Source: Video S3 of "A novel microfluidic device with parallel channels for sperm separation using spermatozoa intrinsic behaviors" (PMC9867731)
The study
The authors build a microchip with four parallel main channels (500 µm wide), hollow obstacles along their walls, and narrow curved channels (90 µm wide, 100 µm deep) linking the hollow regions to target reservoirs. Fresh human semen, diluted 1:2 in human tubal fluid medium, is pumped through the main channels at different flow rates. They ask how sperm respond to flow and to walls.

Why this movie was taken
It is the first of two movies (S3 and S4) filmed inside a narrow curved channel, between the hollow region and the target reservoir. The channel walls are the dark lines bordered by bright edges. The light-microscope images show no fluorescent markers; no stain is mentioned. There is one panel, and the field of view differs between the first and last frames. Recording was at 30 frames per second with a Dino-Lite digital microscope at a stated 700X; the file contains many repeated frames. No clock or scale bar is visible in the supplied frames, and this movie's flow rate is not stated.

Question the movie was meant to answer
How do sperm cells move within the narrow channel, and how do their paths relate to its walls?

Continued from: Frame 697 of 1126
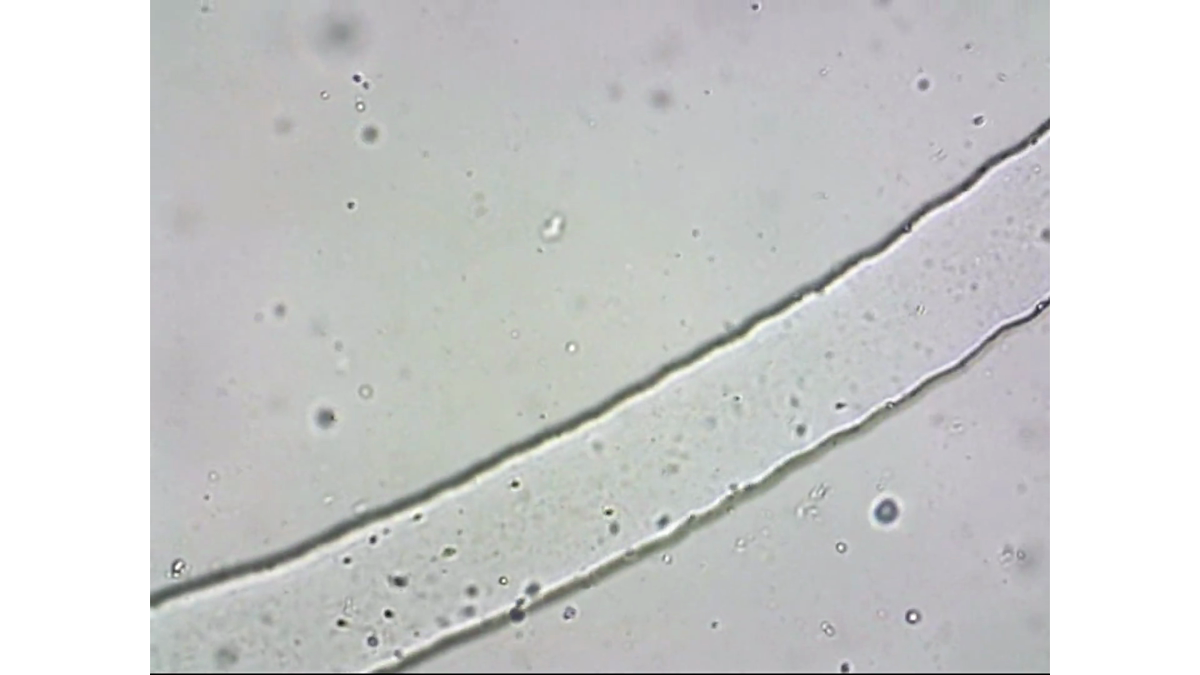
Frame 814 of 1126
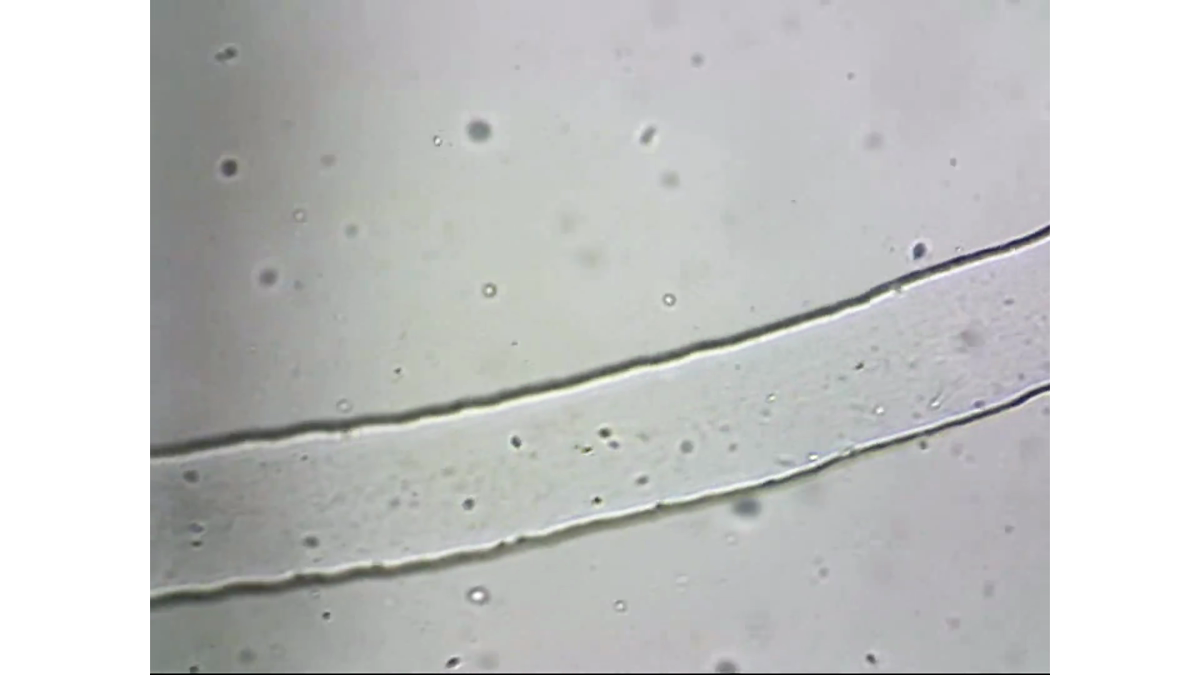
Anchored cells share the channel with sperm that keep following its walls. Once focus sharpens, at least three small bodies move along the outer wall toward the opening at about 40-65 µm/s, while a fourth goes the other way, toward the reservoir, at about 45 µm/s. Two more run along the inner wall toward the opening, one at about 50 µm/s for 65 µm before edging some 10 µm off the wall. Opposite movement on one wall at the same time fits swimming, not a current. After the view slides about five channel widths further, other small bodies advance along the outer wall toward the reservoir and one along the inner wall toward the opening, so the behaviour continues deeper in the channel.

The group of dark, partly elongated bodies keeps its spacing to the fixed clump outside the inner wall for nearly 2 s, and a mid-channel pair and its darker neighbour also stay put. If these are sperm, they are probably immotile or stuck. Several bodies turn from dark to bright without moving as focus changes, so a change in contrast alone does not mean that a cell has left.

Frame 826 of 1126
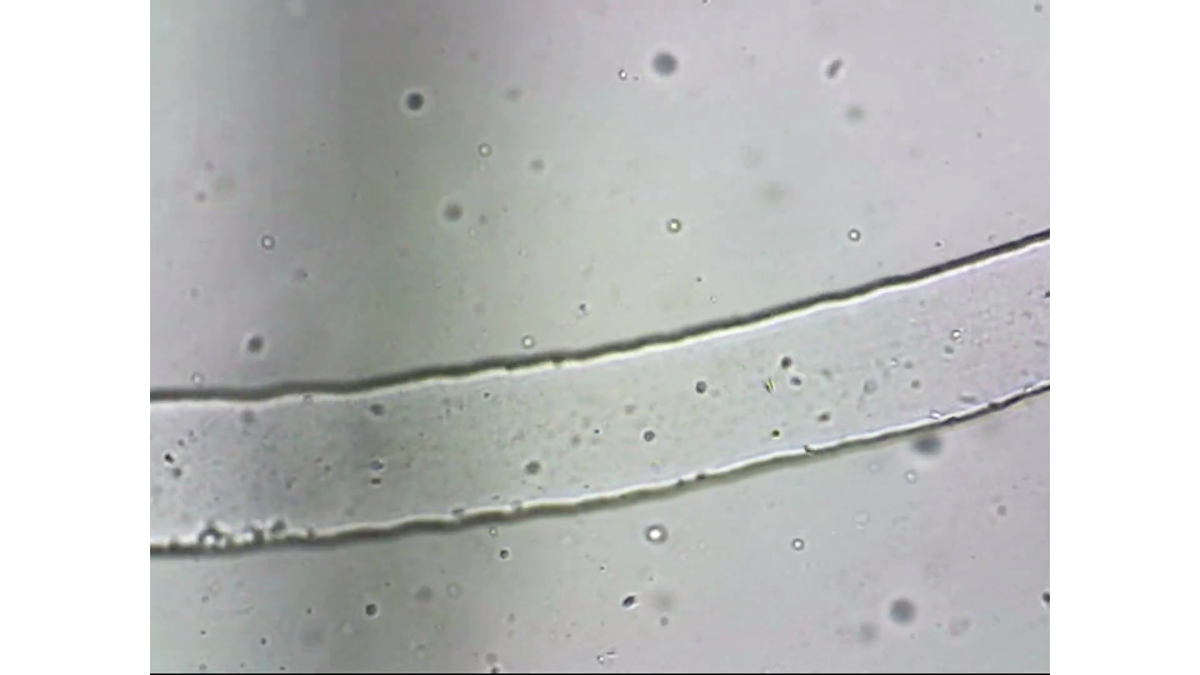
Cells travel both ways along both walls while most mid-channel bodies stay anchored. On the outer wall several small bodies advance toward the reservoir at about 35-60 µm/s, and another runs toward the opening at about 60 µm/s. On the inner wall two small bodies move in opposite directions, each near 35-40 µm/s. Simultaneous opposite movement on the same wall argues strongly for swimming, with the wall guiding sperm whichever way they face.

Away from the walls, a round, slightly blurred cell runs parallel to the outer wall, back toward the opening, about 20 µm or more from it. It gains about 23 µm in 0.4 s, roughly 50-60 µm/s if the channel is 90 µm wide, so it is probably another sperm, travelling without wall contact.

As the view moves toward the reservoir, a row of bodies comes into sight along about 60 µm of the outer wall. It does not move, so adhered or settled cells, or debris, are likelier than sperm swimming along the wall.

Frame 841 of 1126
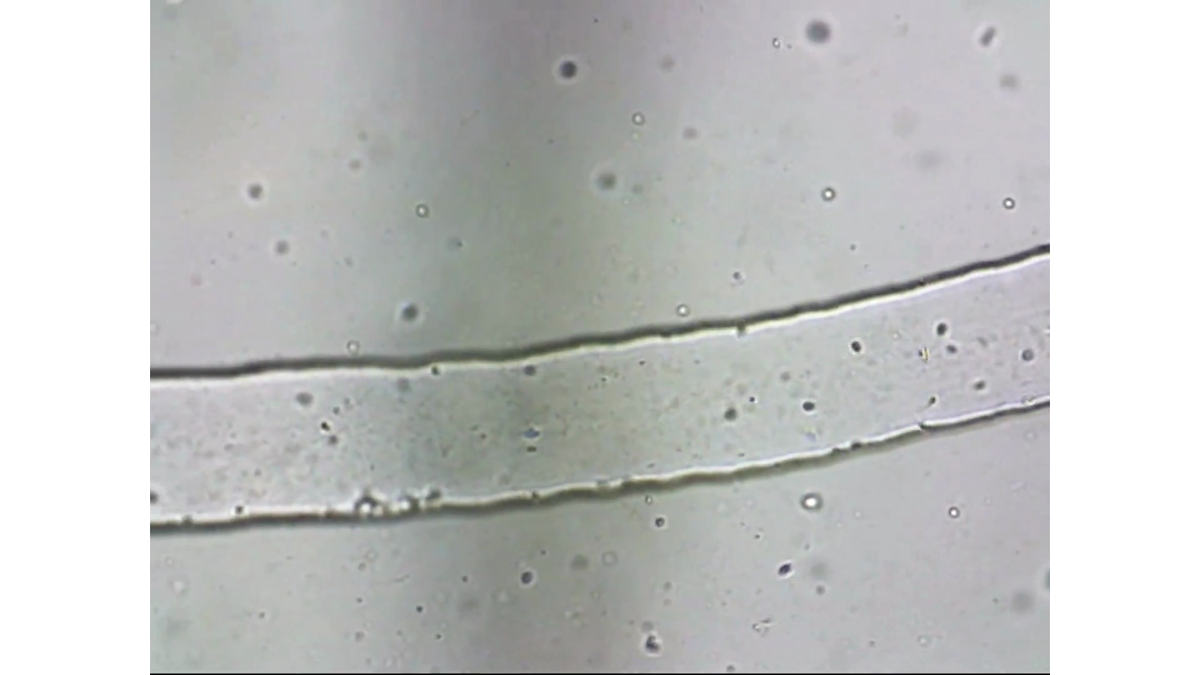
Sperm keep moving in opposite directions along and near the walls while their neighbours stay anchored. The round cell gains roughly 25-30 µm toward the opening in 0.5 s, close to its earlier speed, and veers perhaps 10 µm further from the outer wall. It therefore passes near that wall without following it.

On the inner wall, a small body advances 15-20 µm toward the reservoir, still touching the wall, while another further along the same wall goes the opposite way. On the outer wall, too, small bodies advance toward the reservoir as another heads for the opening. Since cells pass both ways along each wall, one shared current does not explain them; these are good candidates for wall-following sperm, probably held by steric contact and hydrodynamics. Tails are still unresolved.

The clustered row on the outer wall and the dark mid-channel group keep their places, supporting adhesion or settling. Contact with a wall therefore does not by itself make a cell travel along it.

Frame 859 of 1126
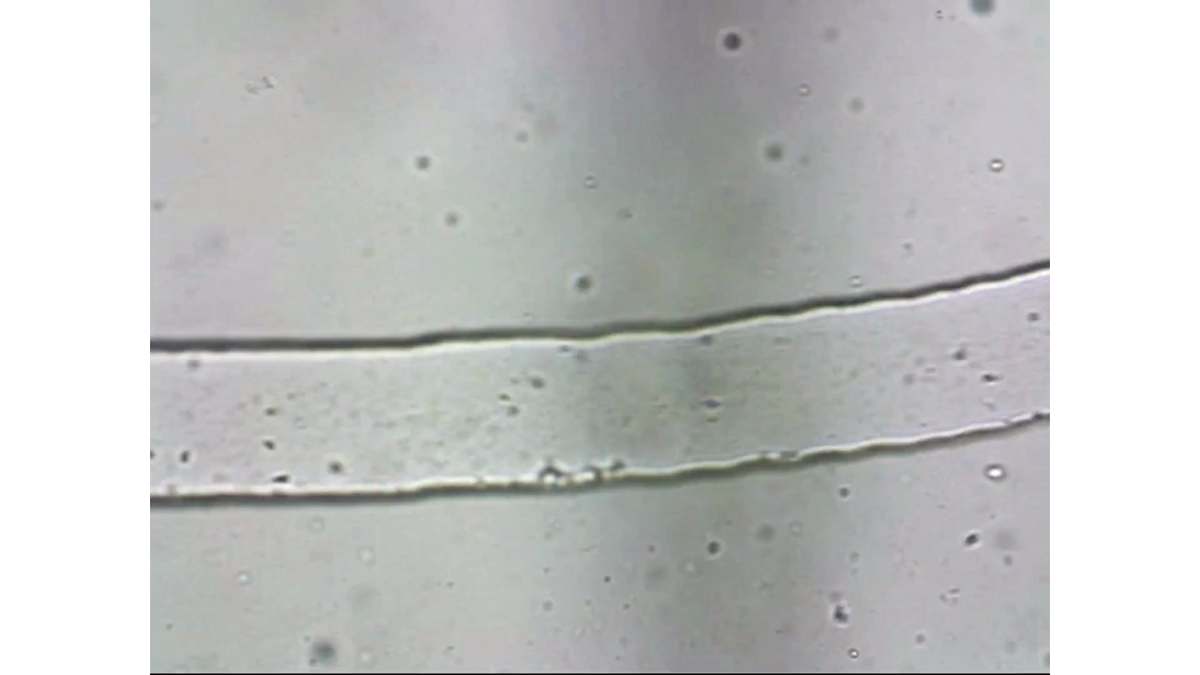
Cells move along opposite walls, and both ways along the outer wall, which is strong evidence for wall-following sperm. The inner-wall cell gains another 25-30 µm toward the reservoir in 0.6 s, passing a stationary pale body without leaving the wall. On the outer wall, a small cell heads toward the opening at about 50-55 µm/s as it nears the clustered row from the reservoir side. On the opening side of the row, two others meet and pass, one going toward the reservoir and one toward the opening, both near 50 µm/s. Fluid slows close to a wall, and no current carries neighbours both ways along it, so flagellar propulsion very probably drives them, with steric contact holding them there, although no tail is resolved.

Away from the walls, a round cell passes the anchored mid-channel group toward the opening at about 50 µm/s. Beside the two-way wall traffic, this needs no backward current; it is probably a sperm swimming free of the walls. The row and the mid-channel group stay anchored.

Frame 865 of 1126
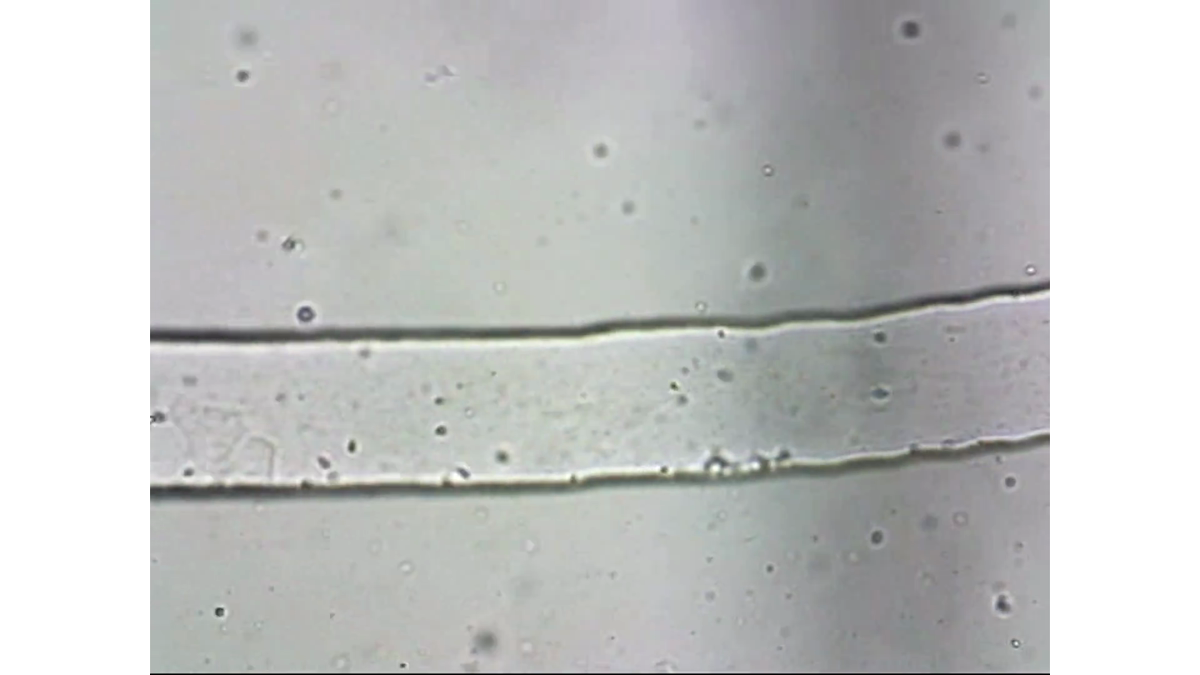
The inner-wall cell keeps advancing toward the reservoir, so its wall-following now persists for more than a second. In 0.2 s it draws another 7-10 µm ahead of the stationary pale body beside it, about 35-50 µm/s, without leaving the wall. The round cell away from the walls moves a further 10 µm or so toward the opening, again near 50 µm/s. Since cells are also going both ways along the outer wall, the simplest reading is sperm swimming in opposite directions; nothing here shows a current that the inner-wall cell would be swimming against.

On the outer wall, a small body still heads toward the opening as it comes up to the clustered row, and on the far side of the row another continues toward the reservoir. Both stay against the wall.

The clustered row and most mid-channel bodies stay anchored. Faint angular outlines newly visible toward the reservoir could be shed epithelial cells or surface marks.

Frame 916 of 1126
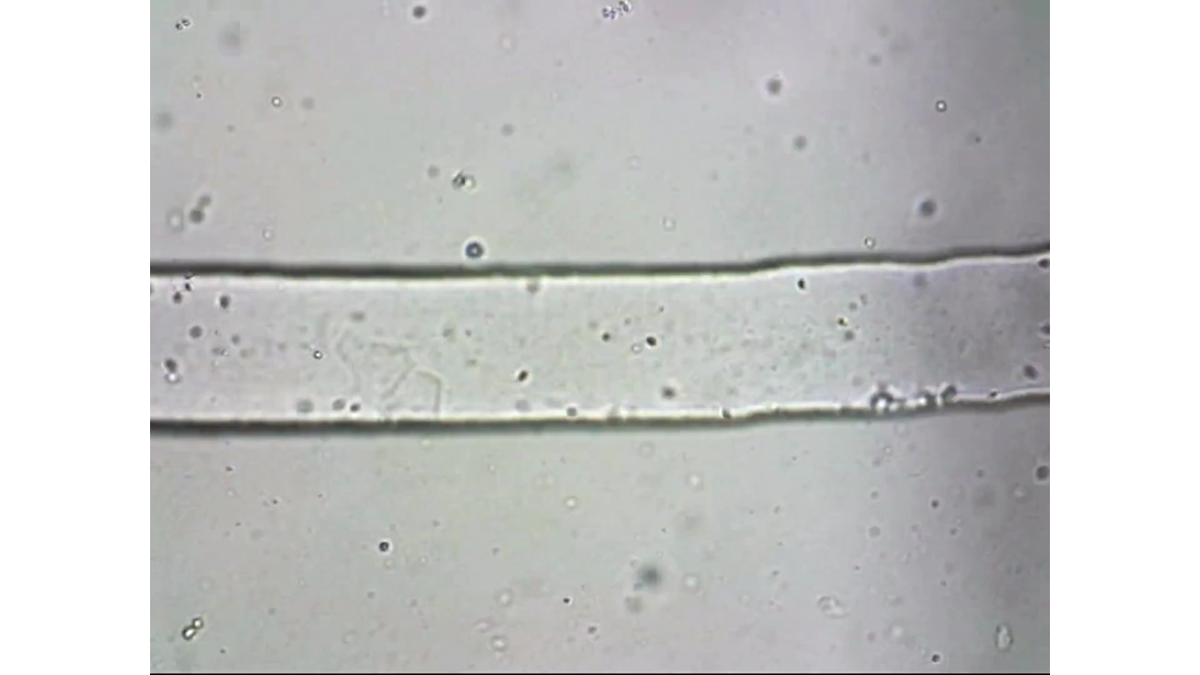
Sperm move both ways along the walls and also leave them, while neighbours stay anchored. The round cell away from the walls keeps heading for the opening at about 50 µm/s, but also slides steadily some 35-40 µm across the channel toward the outer wall. Laminar flow would carry a passive cell roughly parallel to the walls, so flagellar propulsion is likely.

The inner-wall cell leaves its wall early, then continues toward the reservoir about 10-15 µm from it, at roughly 30 µm/s. Contact therefore held it only temporarily. Further toward the reservoir, another cell works its way along the inner wall toward the opening at about 35 µm/s. On the outer wall, one small cell passes the anchored row toward the opening for nearly 100 µm at about 55-60 µm/s, and others run the same way at 35-75 µm/s. One approaches along the same wall from the opposite side, at about 30-40 µm/s, until they become indistinguishable beside the row. Walls guide sperm without fixing their direction, though tails remain unresolved.

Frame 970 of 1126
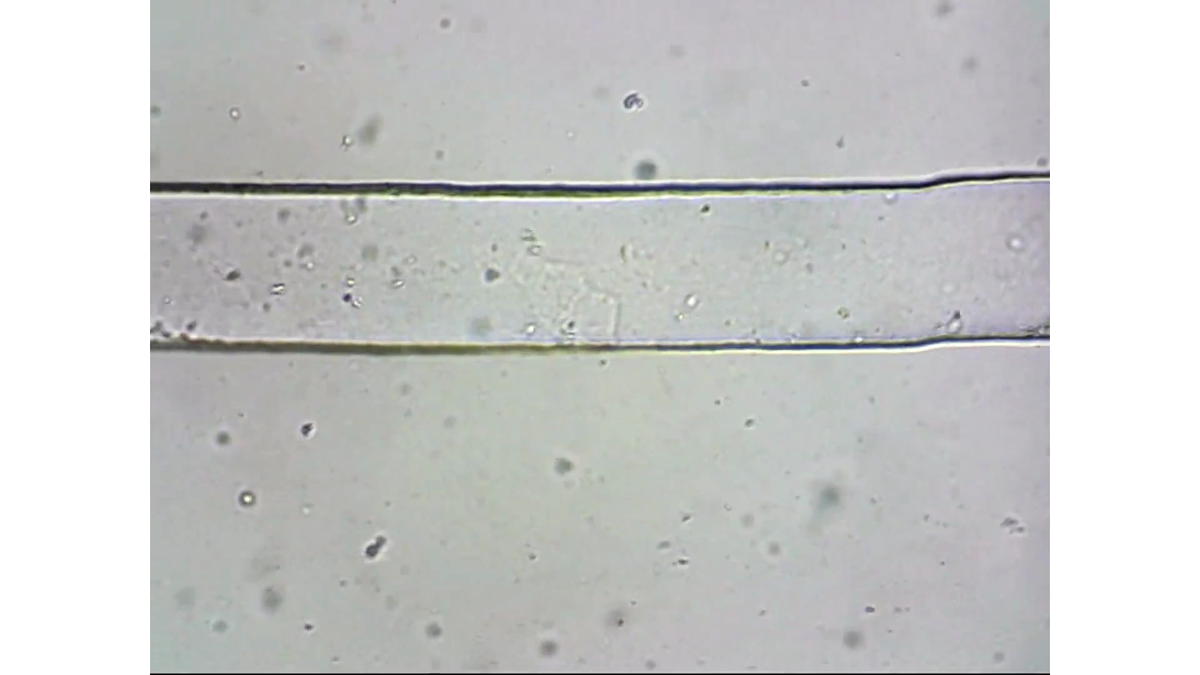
Sperm travel in file through mid-channel and along the walls while many neighbours stay anchored. Two cells run one behind the other toward the opening: the leading cell gains about 55 µm in 1.2 s (roughly 45 µm/s) and the trailing one about 70 µm (roughly 60 µm/s), closing their gap from nearly 30 to about 10 µm. Differing tail-driven speeds are likelier than a shared current, though different depths could still explain it. Both begin some 20 µm from the inner wall and edge 5-10 µm further away, so they travel parallel to it without following it.

Other cells do follow walls. Along the outer wall several run toward the opening at about 45-75 µm/s and one goes the other way, toward the reservoir, at about 50 µm/s. Along the inner wall at least one moves toward the opening at about 30 µm/s, and another crosses from mid-channel to reach that wall. The bodies that keep their places fit adhesion or settling. The focus change then blurs identities, and tails remain unresolved.

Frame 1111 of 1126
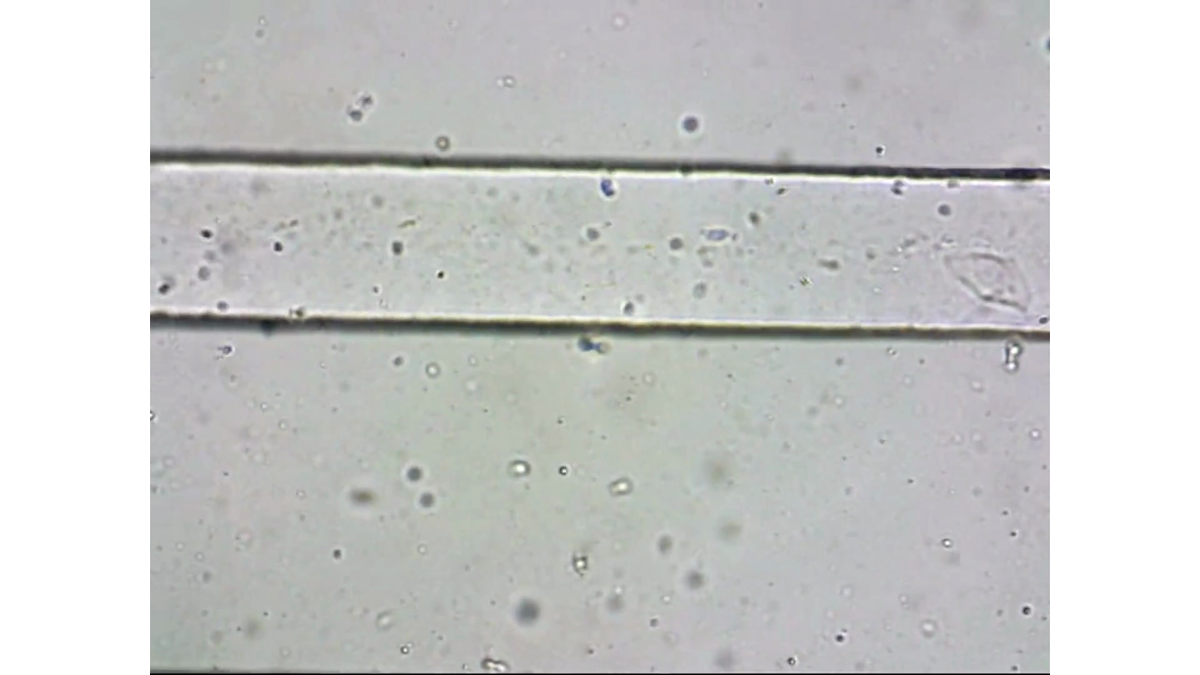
Sperm run along both walls in both directions here and cross between them. On the outer wall several small cells move toward the opening at about 40-60 µm/s, one for about 100 µm, while another leaves in the opposite direction. On the inner wall one advances about 130 µm toward the reservoir at roughly 60 µm/s, followed by others, as some go back toward the opening. One cell leaves the outer wall and slants across the whole lumen to the inner wall in 1.8 s, at about 65 µm/s, and another crosses the opposite way. Walls therefore hold a sperm for a while, and a departing cell soon meets the facing wall.

In mid-channel a slower round cell passes a stationary pale, elongated body toward the reservoir at 25-30 µm/s, probably swimming without wall contact, although tails are unresolved and lookalikes could be confused.

A wall-side cluster and several dark bodies keep their places, fitting adhesion or settling. So does a folded, angular sheet about 50 µm across, whose size and thin outline suit a shed squamous epithelial cell.

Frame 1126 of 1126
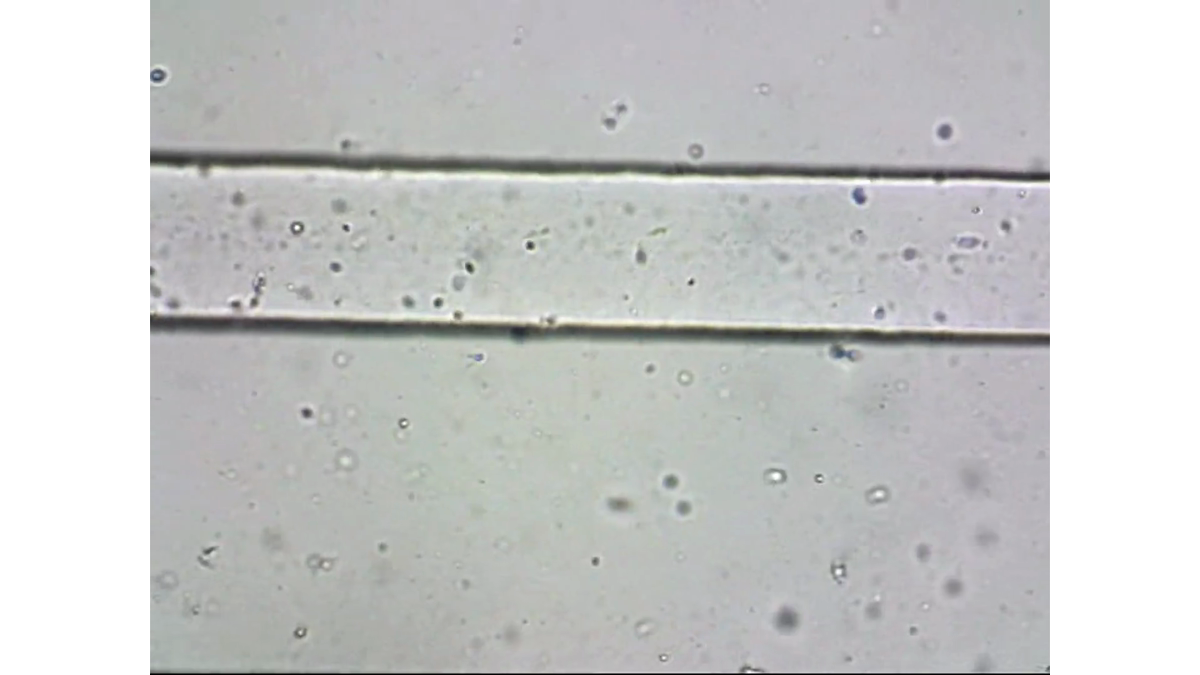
Several cells are still moving independently in these last 0.5 s, while most bodies hold their places as the view slides on toward the reservoir. The mid-channel round cell draws another 12 µm or so ahead of the stationary pale, elongated body, about 25 µm/s, so its slow advance continues. A dark cell instead crosses the lumen by roughly 15 µm toward one wall. Near that wall, two adjacent bodies part, their gap widening from about 9 to 18 µm. Such differing directions fit flagellar propulsion better than a shared current, although tails remain unresolved and lookalikes could be confused.

One body touching the same wall shifts about 9 µm along it, then stops, a short piece of wall-following at most. A newly visible cluster by the wall stays still, fitting adhesion or agglutination.

Overall, most of the sperm that travel do so close to a side wall, in either direction, and leave it only at times. At the sharp bend, one sperm followed the outer wall round the concave side, while another left the inner-side wall at the convex corner and crossed to the outer wall.

